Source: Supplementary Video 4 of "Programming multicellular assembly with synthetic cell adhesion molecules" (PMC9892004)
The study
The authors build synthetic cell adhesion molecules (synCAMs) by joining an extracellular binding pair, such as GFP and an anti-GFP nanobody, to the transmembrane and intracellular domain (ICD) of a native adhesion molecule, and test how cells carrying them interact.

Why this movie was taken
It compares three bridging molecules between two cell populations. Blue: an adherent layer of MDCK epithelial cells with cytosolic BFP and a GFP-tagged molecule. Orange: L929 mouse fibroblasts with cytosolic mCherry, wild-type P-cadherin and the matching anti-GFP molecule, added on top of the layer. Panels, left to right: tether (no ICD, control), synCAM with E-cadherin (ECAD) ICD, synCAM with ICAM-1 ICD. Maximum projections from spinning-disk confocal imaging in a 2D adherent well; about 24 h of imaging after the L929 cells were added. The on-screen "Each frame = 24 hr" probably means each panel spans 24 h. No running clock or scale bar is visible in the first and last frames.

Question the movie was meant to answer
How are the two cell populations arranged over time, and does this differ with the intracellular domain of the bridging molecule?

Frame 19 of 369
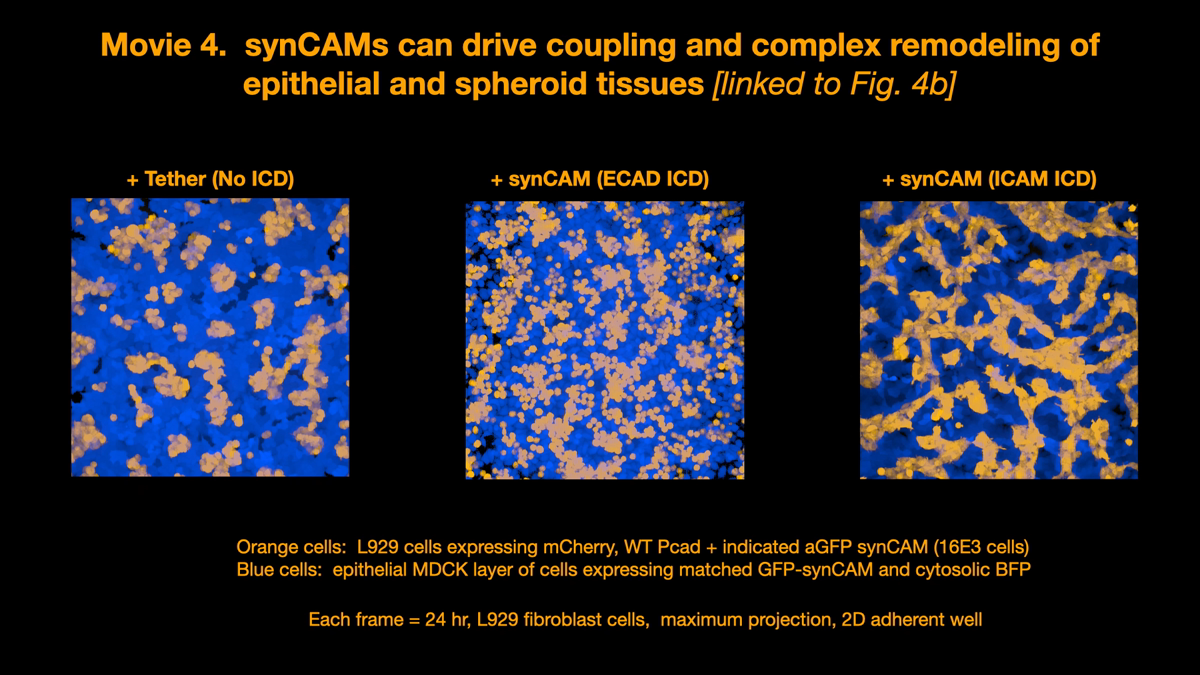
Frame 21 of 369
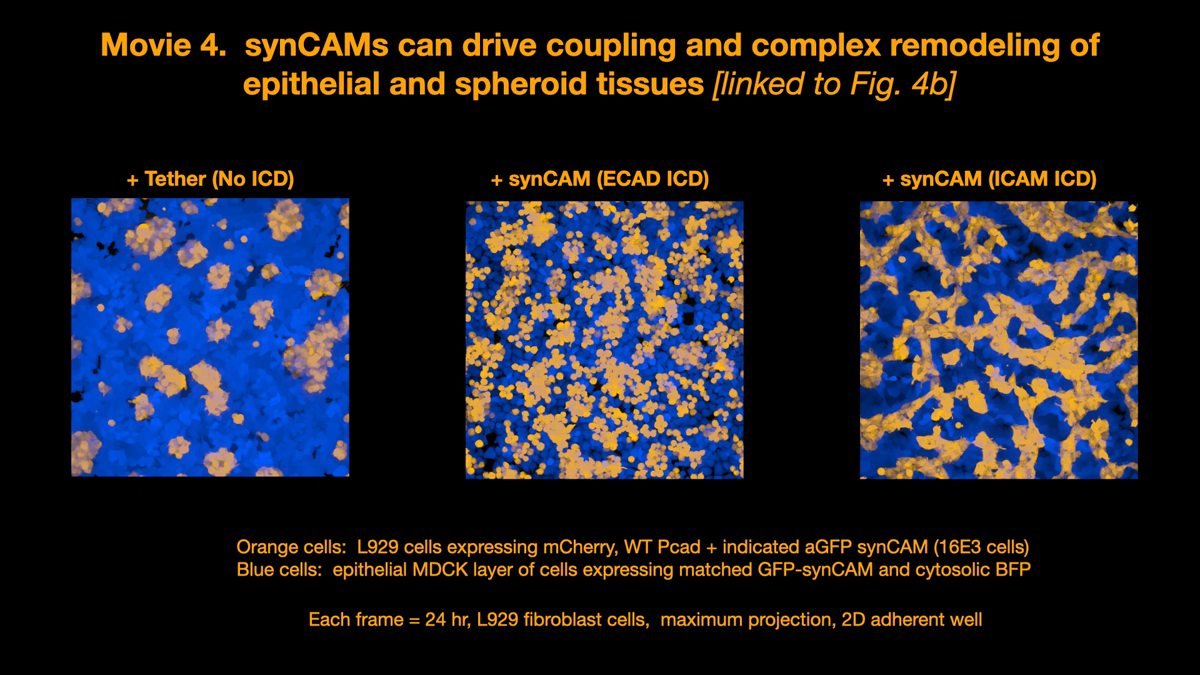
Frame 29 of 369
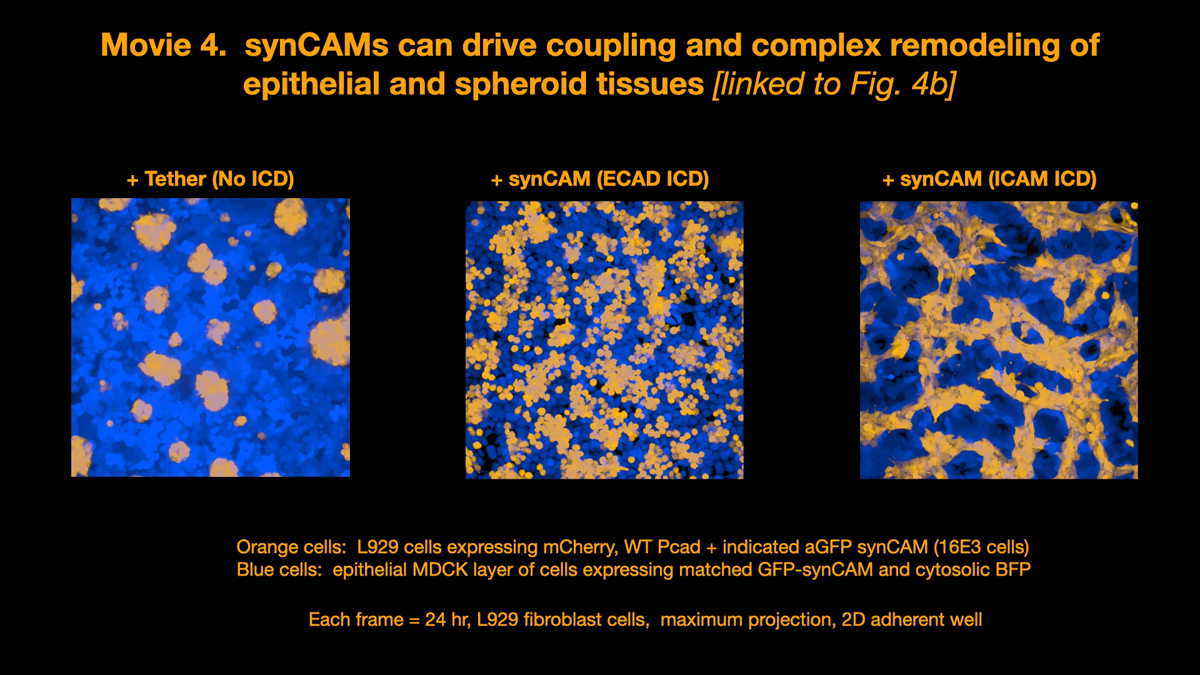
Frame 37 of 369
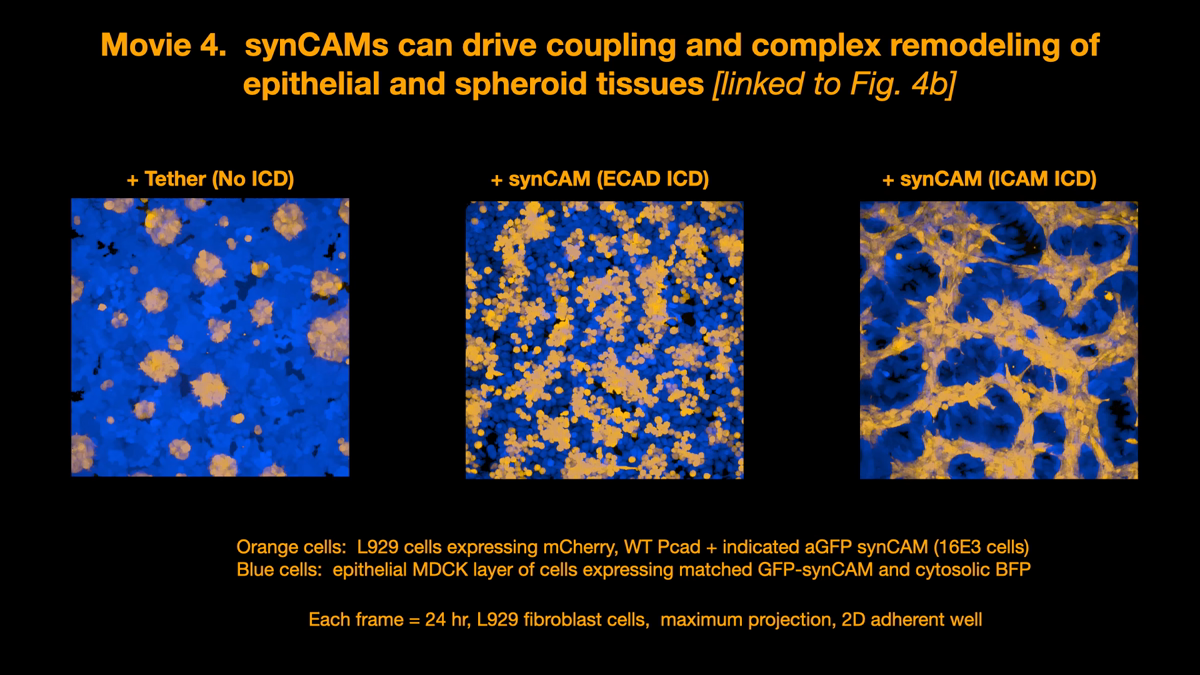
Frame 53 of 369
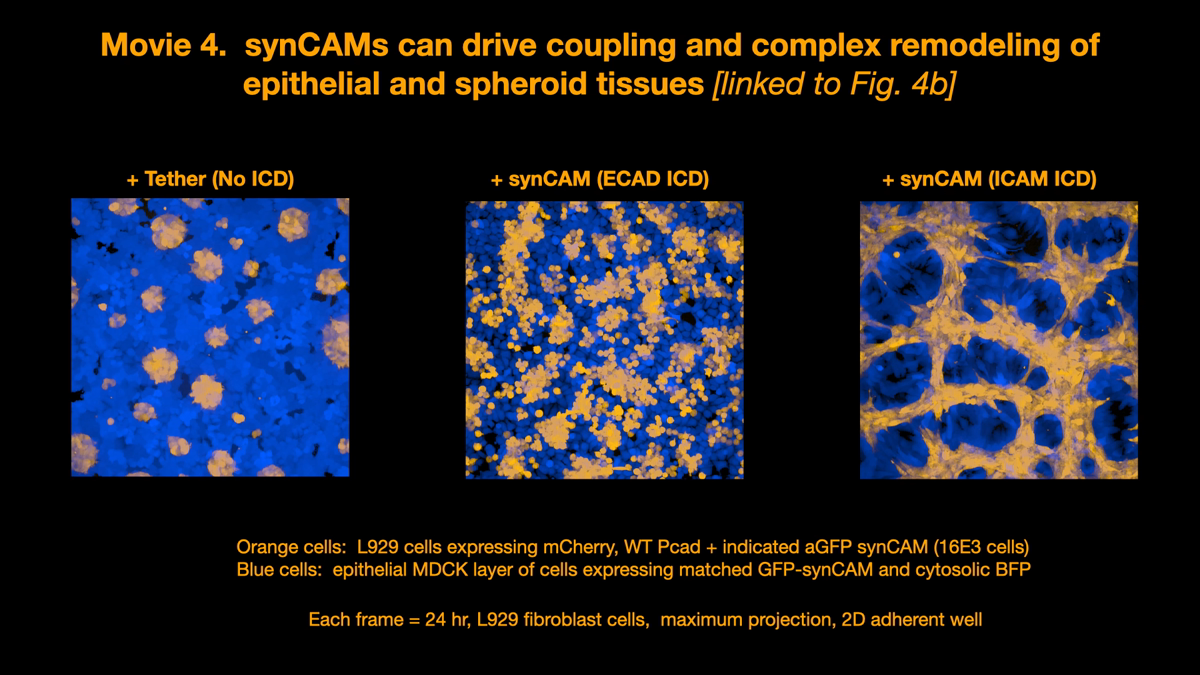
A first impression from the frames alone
Dark, partly radial streaks open and then recede in the epithelium between fibroblast strands. Seen: while the mesh tightens, sharp low-BFP streaks grow inside the islands, several as wedges or spokes between petal-like MDCK cells around a dark centre. Notes put them at under 1% of uncovered layer, rising to about 8% by frame 75 and falling to about 5% later, while tether-layer gaps stay fixed. Inference: fibroblast pull at the rim may stretch MDCK cells radially, thinning or splitting the centre, and later strand widening may relax it. Partial recovery suggests reversible strain rather than simple death. Some dark patches were present by frame 19, so tension may enlarge earlier weak points. Folding, doming or loss of cytosolic signal could look the same.

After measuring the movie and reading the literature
Pulled epithelial layer splits, then partly refills
In one filmed field, an epithelial layer bonded to a tightening fibroblast mesh is drawn toward the strands while dark gaps open for about 8 hours, and by 24 hours the total gap area has roughly halved; what closes the gaps was not tested.

Fibroblasts bonded to an MDCK layer through the ICAM-tailed molecule gather into a mesh. Do dark streaks open in the epithelium between strands and then recede, and does tension explain both? No perturbation, membrane label, z-stack or second field was available, so cause is inferred throughout.

The streaks open and partly recede. Dark area in the uncovered layer rises from 0.5% to 8.6% at frame 75 and falls to 5.0%. The peak sits at the same time for 8 of 8 thresholds, but the fall nearly vanishes at the most lenient one. Pixels never covered by fibroblasts go from 0.7% to 19% to 11.5%, so these are not merely old gaps revealed. Dark fraction rises between t4 and t8 in 8 of 10 islands and is lower at t24 in 8 of 9; of the six well-gapped islands all fall, but only three by half or more. All six touch the border, and the three fully enclosed islands hardly open. The tether layer stays near 0.5%; the ECAD layer changes less and does not recover.

The pulling half holds up fairly well. Epithelial texture moves toward the strands at 0.58 pixels per step up to t7, in every island at four of seven steps, and stops as gap growth stops. That fibroblasts supply this force is likely, not shown; a fibroblast-free GFP-ICAM layer is missing.

The 'reversible strain' half is undecided. After t8 mean motion is about zero, which argues against strong recoil. Yet divergence is slightly negative or zero in every printed step from t9, and the method could miss slow recoil. Refilling in place is clear by eye in the upper-left island. Counting pixel fates does not help: 62% of gap pixels turn blue by t24, but so do 64% in the unchanged tether layer, because gaps move. Spreading of neighbours is my preferred reading, at about even odds.

The radial description is weak. At the peak, radial order does not exceed that of mismatched real frames; it is borderline at t2-t4 and clear from t10-t12. Spokes in single islands do not show that radial stretch caused splitting, and the order of events stays open.

The source paper already reports reduced confluence and suggests that the strong bridge pulls MDCK cells up; Fig. 5b shows holes and streaked islands at 24 h. Its time plots cover fibroblasts only. Hole opening and healing in monolayers is a discussed phenomenon. What remains is the time course in one field: an early peak and partial loss of gap area. More fields, membrane-labelled z-stacks and a fibroblast-free layer would test it.

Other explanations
(1) Thinning or doming of intact cells: for - cytosolic BFP cannot tell, and pixels dark at t8 but not at t24 stay dim (87 vs 120); against - median 10/255, sharp branching edges, black holes in the paper's 3D render. About 25%, possibly mixed with gaps.
(2) Elastic recoil as strands widen and tension relaxes (the first reader's view): for - gap fraction follows uncovered area (rho 0.93 t8-t24; step-to-step rho 0.67 over the whole series), slightly negative divergence after t8; against - mean rim motion 0.04 px per step and still outward. About 30% as the main cause of refilling.
(3) Cell death or loss of BFP: for - a few bright round bodies late in the left-central island, which stays gapped (11.6% at t24); against - timing locked to outward motion, net refilling. About 7%.
(4) Uncovering of older gaps: 46% of pixels dark at t8 were covered at t0, but never-covered pixels show the same rise. About 5% in ICAM, higher for ECAD.
(5) Bleaching, display scaling, focus: relative thresholds give the same peak; overall blue steady after t4. About 3%.
(6) GFP-ICAM MDCK layer opening by itself: the tether layer does not, but it is a different cell line and the fibroblast-free control is missing. About 12%.
(7) Radial stretch as cause of splitting: no radial order beyond null at t8, though borderline at t2-t4; undecided.

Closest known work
Nearest opened: PMC9892004 (source): reports reduced confluence and proposes pulling; left as new are only the kinetics - opening until about t8 and partial refilling in 1 field.
PMC13469578 (opened): model of hole formation in monolayers, discussing MDCK experiments on soft substrates; same - holes open under local stretch, close or persist; differs - self-generated stress at topological defects, no second cell type.
PMC9915997 (opened): stromal cells form a web-like network and wrinkle a neighbouring layer by tension; differs - basement membrane and collagen, wrinkles; no epithelial gaps in the passages read.
Not opened, abstract openings only: PMC5640679, cancer-associated fibroblasts pull and soften basement membrane, making gaps in matrix; PMC8478414, radial alignment at the edge of confined fibroblast layers; PMC13404738, closure of large epicardial gaps compared with MDCK.

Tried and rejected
First gap count included black margin; repeated with measured bounds. First radial test about island centroids was biased by dim centres (bowl image -1) and gave no signal or a negative one; replaced by alignment to the inward normal with radial gradient removed, then tested against mismatched real frames since noise scores slightly positive. Flow repeated with dark pixels masked, time reversal and synthetic zoom. Pixel-fate analysis dropped as evidence: tether gives 64% against 62% in ICAM. 'Radial order arises after splitting' dropped: borderline signal at t2-t4 and clear signal at t10. Strand widening as cause of refilling: correlated trends, undecided. Other movies: no epithelium.

